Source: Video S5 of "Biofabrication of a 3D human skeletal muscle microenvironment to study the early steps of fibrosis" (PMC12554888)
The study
The authors grow primary human skeletal muscle myoblasts in a fibrin/Matrigel gel inside a silicone (PDMS) chip. The cells form a muscle bundle (myobundle) suspended between two horizontal PDMS pillars. They use it to study how fibroblasts, vascular cells and immune cells affect muscle.

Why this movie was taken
Short videos of stimulated myobundles are used to measure pillar displacement and the height at which the tissue attaches to the pillar, from which force is calculated. Bipolar electrical pulses are applied at 1 Hz; the methods describe 1 s of stimulation every 2 s. Stimulation began on day 7 of differentiation. Single transmitted-light view, no fluorescent marker. The dark brown tissue appears to be one end of the myobundle, around a clear horizontal pillar. The second pillar is not in view. Exact day, cell composition, frame interval and scale are not stated for this movie; many frames are duplicates.

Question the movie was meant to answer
What, if anything, do the tissue and the pillar do during electrical stimulation, and with what timing?

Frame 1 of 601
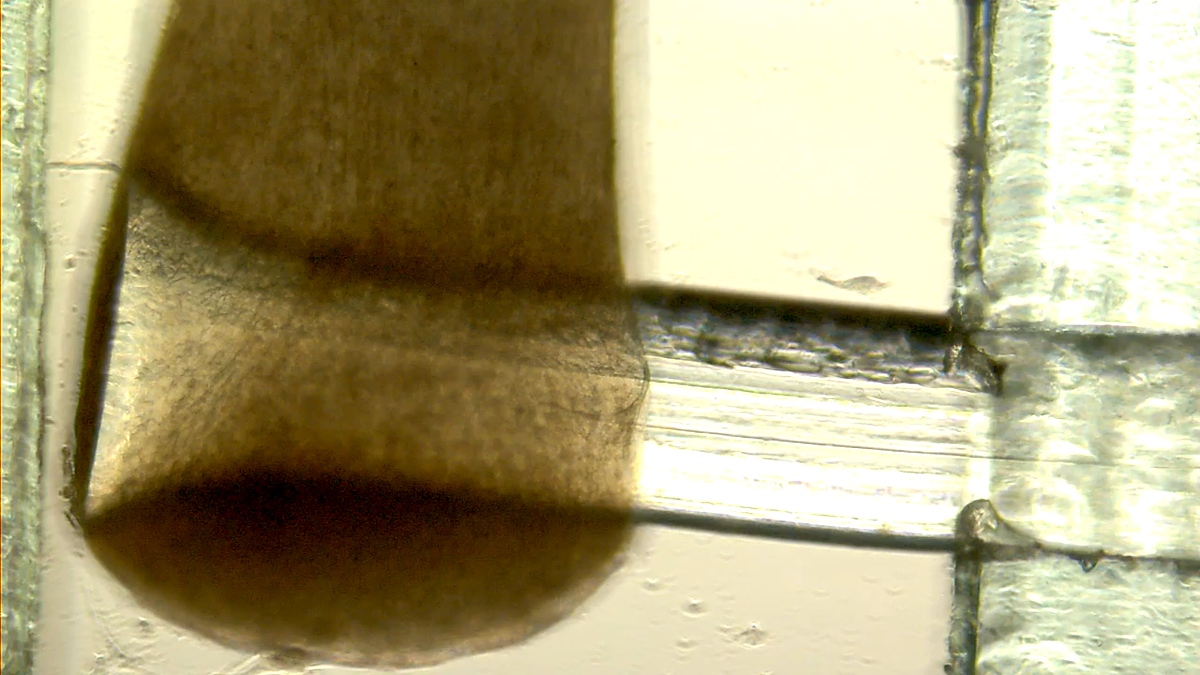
The myobundle is a miniature human muscle held between two elastic anchors, of which we see one end looped around a PDMS pillar. Its myoblasts, cast in fibrin/Matrigel, fuse into multinucleated myotubes that align along the line of tension between the pillars. The dense shaft leading away from the pillar shows faint lengthwise striations that fit this alignment, whereas the thinner sheet over the pillar contains fine, obliquely fanned texture, probably cells and matrix following the stress around the anchor. Individual myotubes and sarcomeres cannot be resolved.

In a working myotube, an electrical pulse depolarises the membrane, the sarcoplasmic reticulum releases calcium, and actin and myosin shorten the sarcomeres. Myotubes twitching together should pull the pillar toward the bundle, and its elasticity should return it as calcium is pumped back. The 1 Hz pulses therefore test excitability, contraction and relaxation together.

For now the tissue appears to be under resting tension: the pillar slopes from its fixed base toward the bundle's body, and its flared end is tilted to match. Bare pillars in the same study's bending tests stand straight, so gel compaction and steady cell traction probably produce much of this bend. The base itself looks slightly tilted, so not all of the slope need be load. One frame cannot show whether a twitch is already under way.

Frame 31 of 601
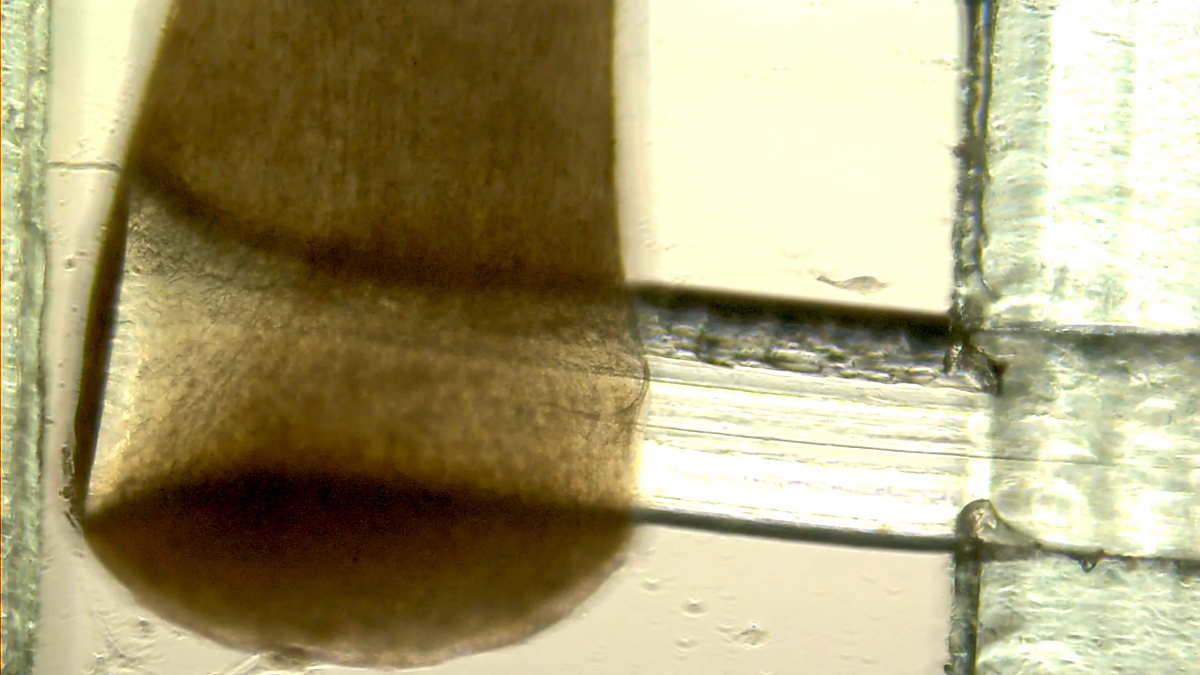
The myobundle gives a full twitch in this stretch and has almost relaxed by its end. It is at rest until frame 13. From about frame 15 the pillar's free end, the fanned tissue and the rounded cap move together toward the bundle's body. They peak at frame 19, with the free end displaced by about 5% of the pillar's thickness, fall to half near frame 24 and to about a tenth by frame 31. The fixed base stays still, so the pillar is bending rather than the whole view shifting.

The pull develops within about four to six frames and then reverses, unlike slow matrix compaction or cell traction. Many myotubes probably shortened together: calcium release engaged their cross-bridges, then reuptake let the elastic pillar recoil. The striated shaft moves the same way but less far than the pillar beside it, so the tissue between them shortens slightly.

One twitch without a pulse marker cannot separate an evoked from a spontaneous contraction; human myobundles in other work do both (PMC4337710).

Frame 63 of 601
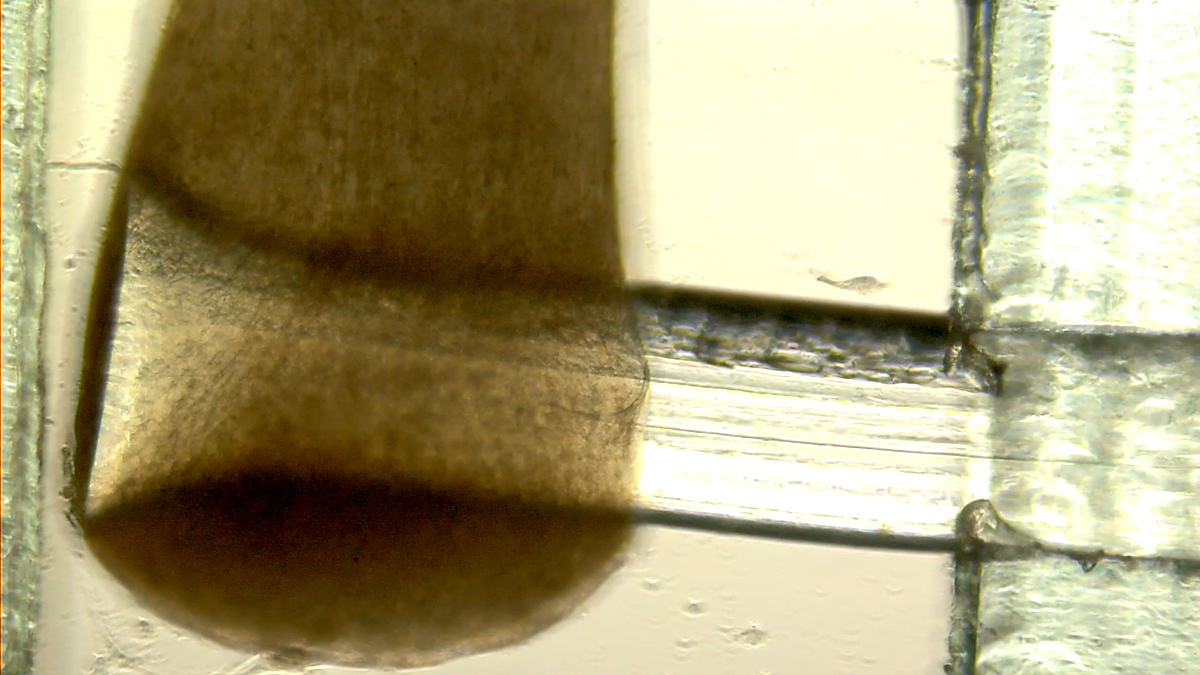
The myobundle finishes relaxing and then rests. About a tenth of the peak pull still bends the pillar at frame 31; this falls to about 3% by frame 41, and from about frame 59 the free end, the fanned tissue and the cap hold one position. No second contraction occurs.

The last part of the recovery is much slower than the first. Lingering calcium or slowly detaching cross-bridges could cause this, but so could the anchor: bare pillars in the same study's bending tests spring back most of the way at once and then creep over roughly the last tenth. The slow tail is therefore not a clean measure of muscle relaxation.

The pillar ends at the position it held before the twitch. The standing load, probably from compacted matrix and cell traction, is unchanged, with no contracture or slip.

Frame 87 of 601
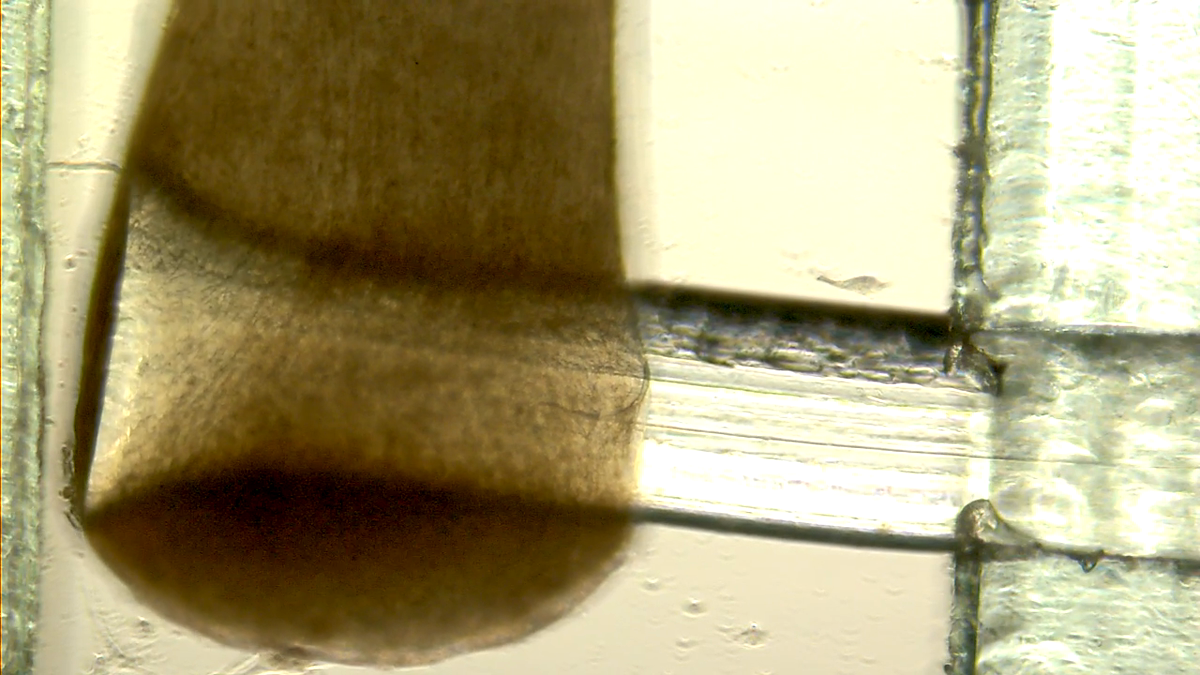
The myobundle twitches a second time and is still relaxing when this stretch ends. It rests through frame 75. From about frame 77 the pillar's free end, the fanned tissue and the rounded cap move toward the bundle's body, peak at frame 81 and are down to about two-fifths of the peak by frame 87. The fixed base again stays still.

The pull matches the first in size and in how fast it rises, and comes about 62 frames later. The myotubes have therefore regained excitability and probably reloaded enough calcium into the sarcoplasmic reticulum for an equal response. Two similar events hint at pacing by the pulses, but one interval is not yet a rhythm.

The tissue moves with the pillar rather than sliding along it. This matters because the force calculation depends on attachment height as well as displacement.

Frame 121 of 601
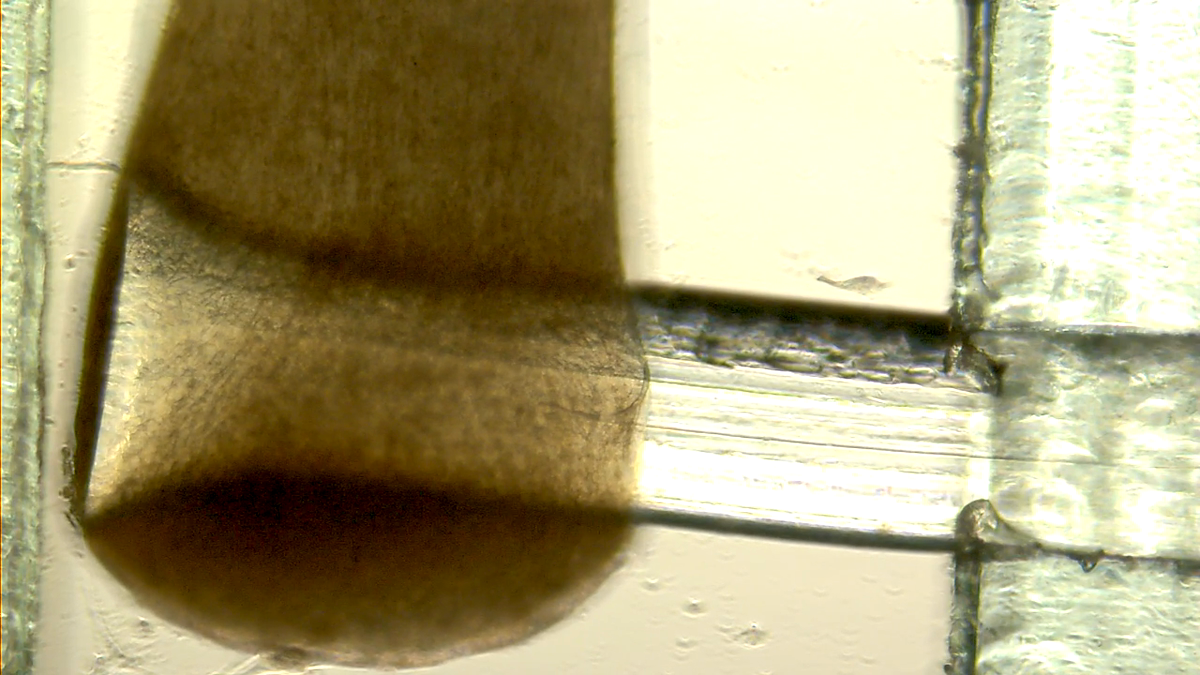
The myobundle relaxes from its second twitch and settles back to rest. About two-fifths of the peak pull remains at frame 87, less than a tenth by frame 93 and about 1% by frame 111. The pillar's free end, the fanned cells and matrix and the cap return together, and no new contraction begins.

From the peak near frame 81, the pillar needs about 5 frames to lose half its displacement and about 12 to lose nine-tenths, compared with roughly 5 frames for the whole pull. Contraction is therefore faster than relaxation. Calcium reuptake and cross-bridge detachment commonly set that slower phase in skeletal muscle, although the elastic pillar and the compacted matrix probably shape it too.

The resting bend is fully regained, so the twitch was a brief addition to a stable standing load.

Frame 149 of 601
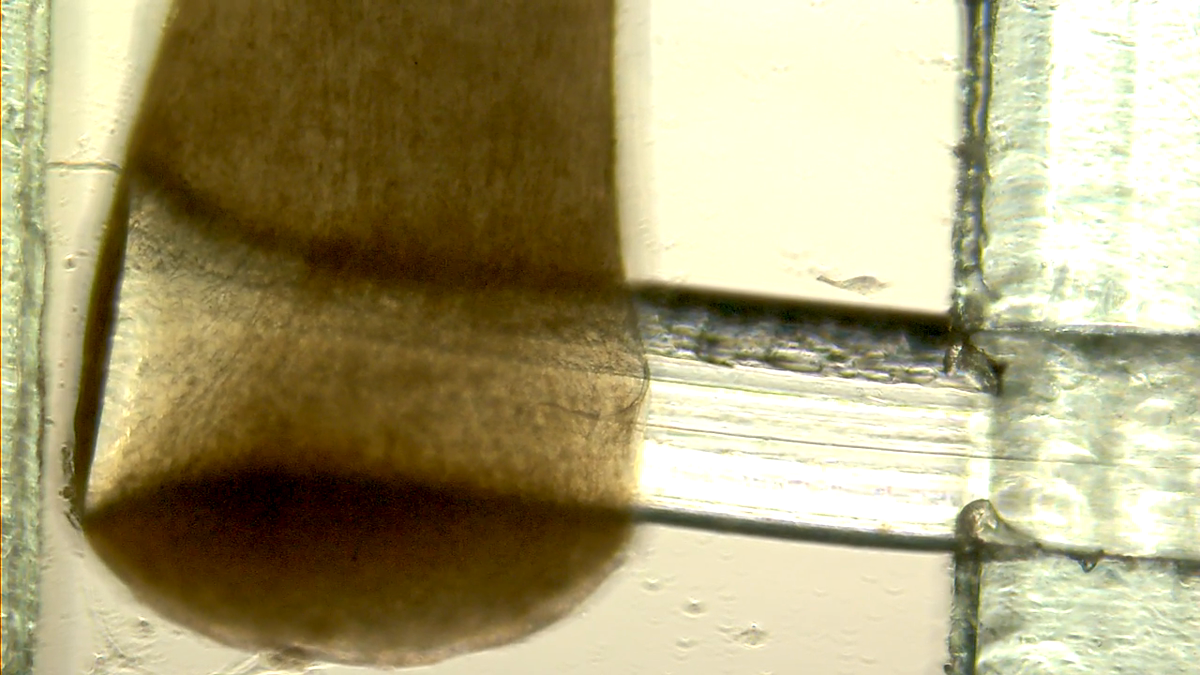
The myobundle twitches a third time, again about 62 frames after the one before. It rests through frame 137. By frame 139 the pillar's free end, the fanned tissue and the rounded cap are moving toward the bundle's body; they peak at frame 143, and by frame 149 a little under two-fifths of the pull remains. The fixed base stays put, and the movement is greatest at the tip, as expected for a pillar held at one end.

Three pulls of equal size with two equal intervals now make a rhythm. Pacing by the pulses is the simplest explanation, because spontaneous twitches in cultured muscle are usually less regular, but no pulse marker is visible.

Each pull rises and falls as a single event, so the myotubes are probably recruited together and relax before the next trigger. There is no fusion of twitches.

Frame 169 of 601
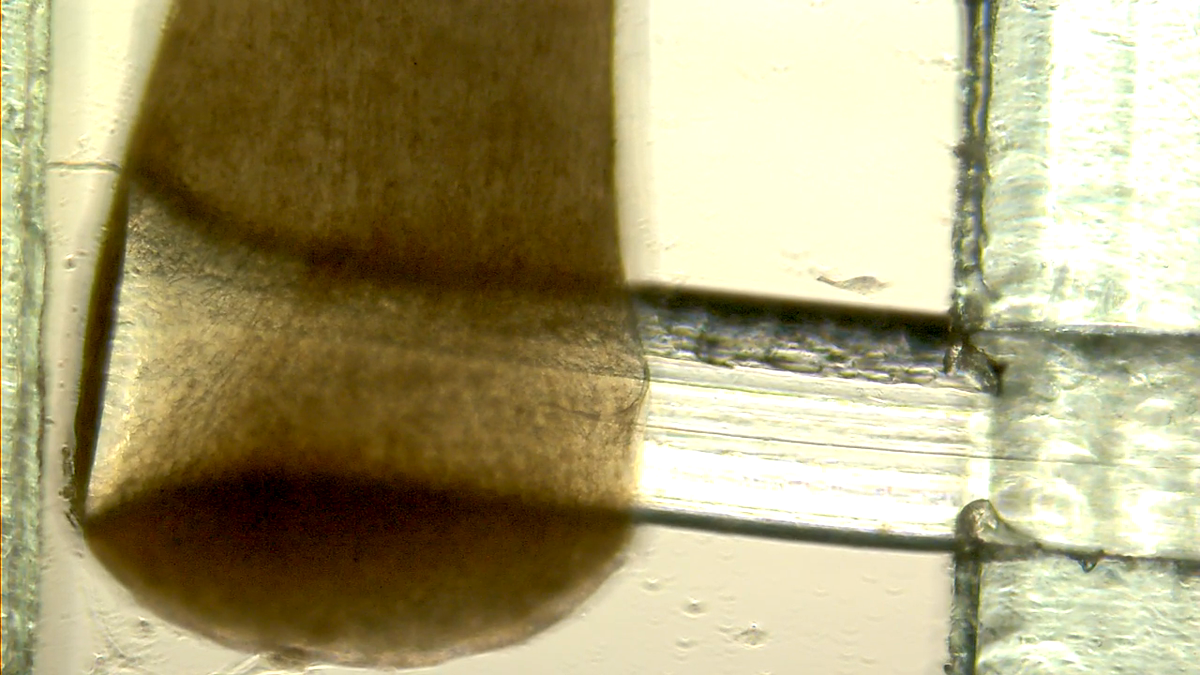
The myobundle relaxes from its third twitch. A little under two-fifths of the pull remains at frame 149; it drops to about 14% by frame 153 and 5% by frame 161, and only about 2% is left at frame 169. The pillar's free end, the fanned tissue and the cap move away from the bundle's body together while the fixed base stays put.

The myotubes are probably pumping calcium back into the sarcoplasmic reticulum and releasing their cross-bridges, which lets the bent pillar recoil. The decay has the same quick fall and slow tail as before. Since bare pillars also creep over the last part of their recoil, the tail need not mean that any myotubes are still active.

The standing bend remains after the twitch has gone, and the tissue shows no slipping along the pillar.

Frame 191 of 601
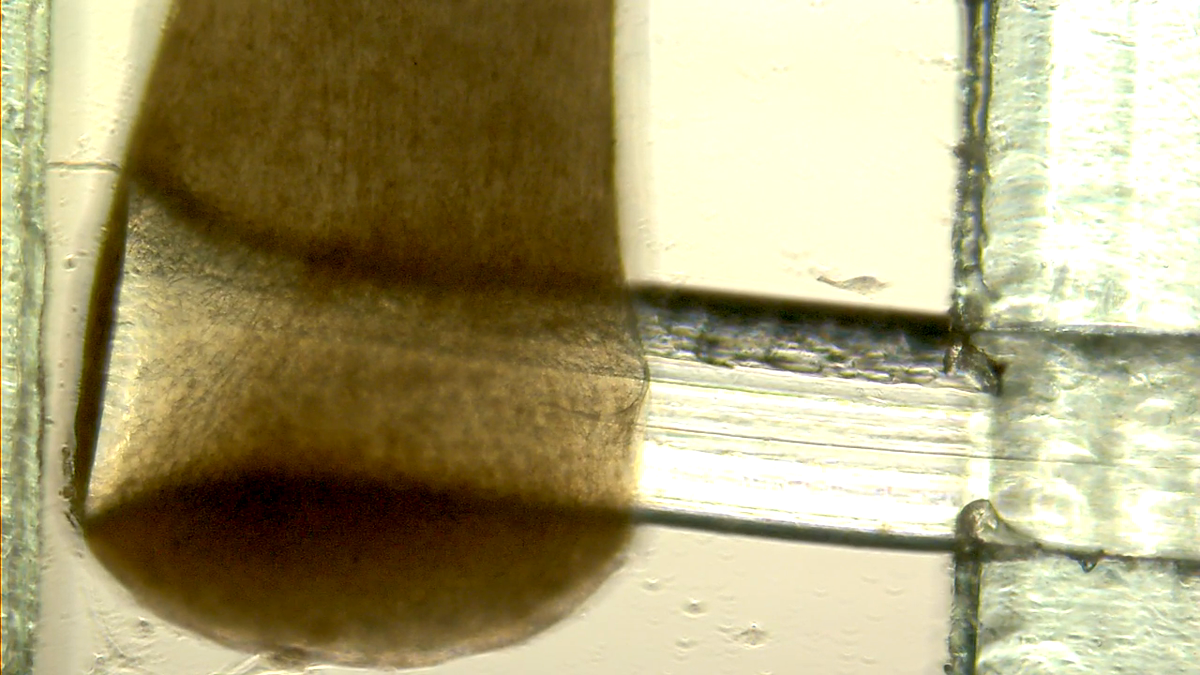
The myobundle is at rest between contractions. The last one or two percent of the third twitch fades, and from about frame 181 the pillar's free end, the fanned cells and matrix and the rounded cap hold still.

The myotubes therefore add no visible force to the standing tension, probably with calcium back in the sarcoplasmic reticulum and few cross-bridges active. The pillar sits where it sat before each of the three twitches. The load carried by compacted matrix and cell traction has neither crept nor eased, and the attachment has not slipped.

This quiet is the rest phase of a cycle, not evidence of weak or unresponsive muscle. At the spacing so far, the next pull is due near frame 200.

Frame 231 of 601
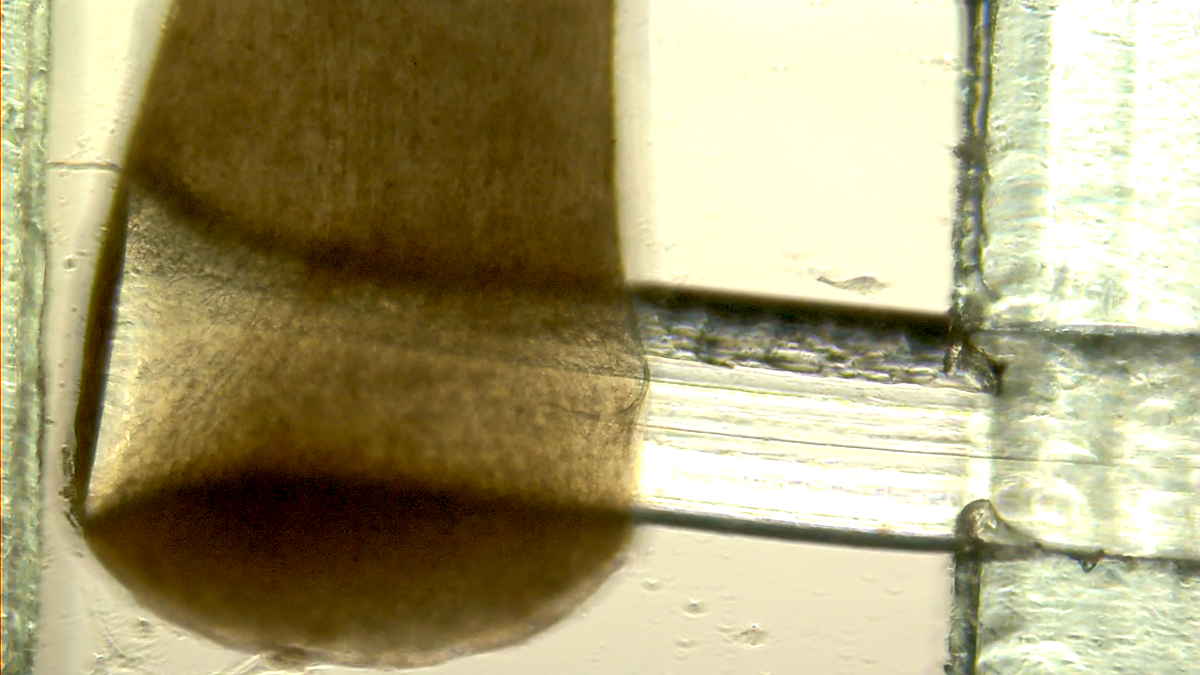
The myobundle twitches a fourth time, at the moment the earlier spacing predicted. It rests through frame 199. By frame 201 the pillar's free end, the rounded cap and the fanned tissue are already well displaced toward the bundle's body; they peak at frame 205. At frame 211 more than a third of the pull remains, by frame 217 it is under a tenth, and by frame 231 the tissue is almost back at rest. The fixed base stays still.

The striated shaft reaches its peak slightly before the pillar's tip and recovers slightly sooner. That order fits myotubes in the shaft driving the motion, with the softer tissue around the anchor and the elastic pillar following a little behind.

Four pulls of the same size give three intervals of about 62 frames. Pulse pacing is now much more likely than spontaneous firing, although the stimulus itself is not visible.

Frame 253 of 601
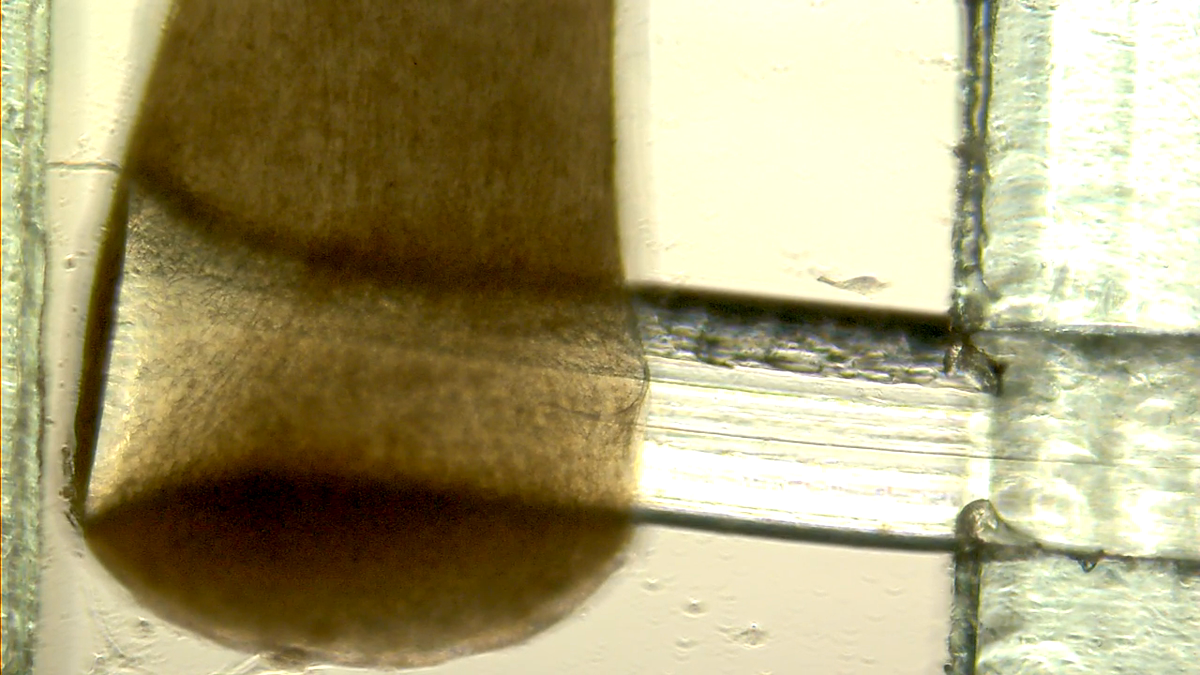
The myobundle is at rest between contractions, with the pillar settling onto the bend it held before its fourth twitch. At frame 231 only about 2% of the pull is left, and this fades by about frame 247. No coordinated movement toward the bundle's body appears.

The myotubes therefore seem to have relaxed fully, probably with calcium back in the sarcoplasmic reticulum and few cross-bridges left active. There is no lingering contracture, so the remaining load is again the standing tension of compacted matrix and cell traction.

No extra, off-beat twitch occurs. Spontaneous contractions, which human myobundles can show early in differentiation (PMC4337710), would not have to respect this pause, so the silence modestly supports pacing. At the same spacing, the next pull is due near frame 262.

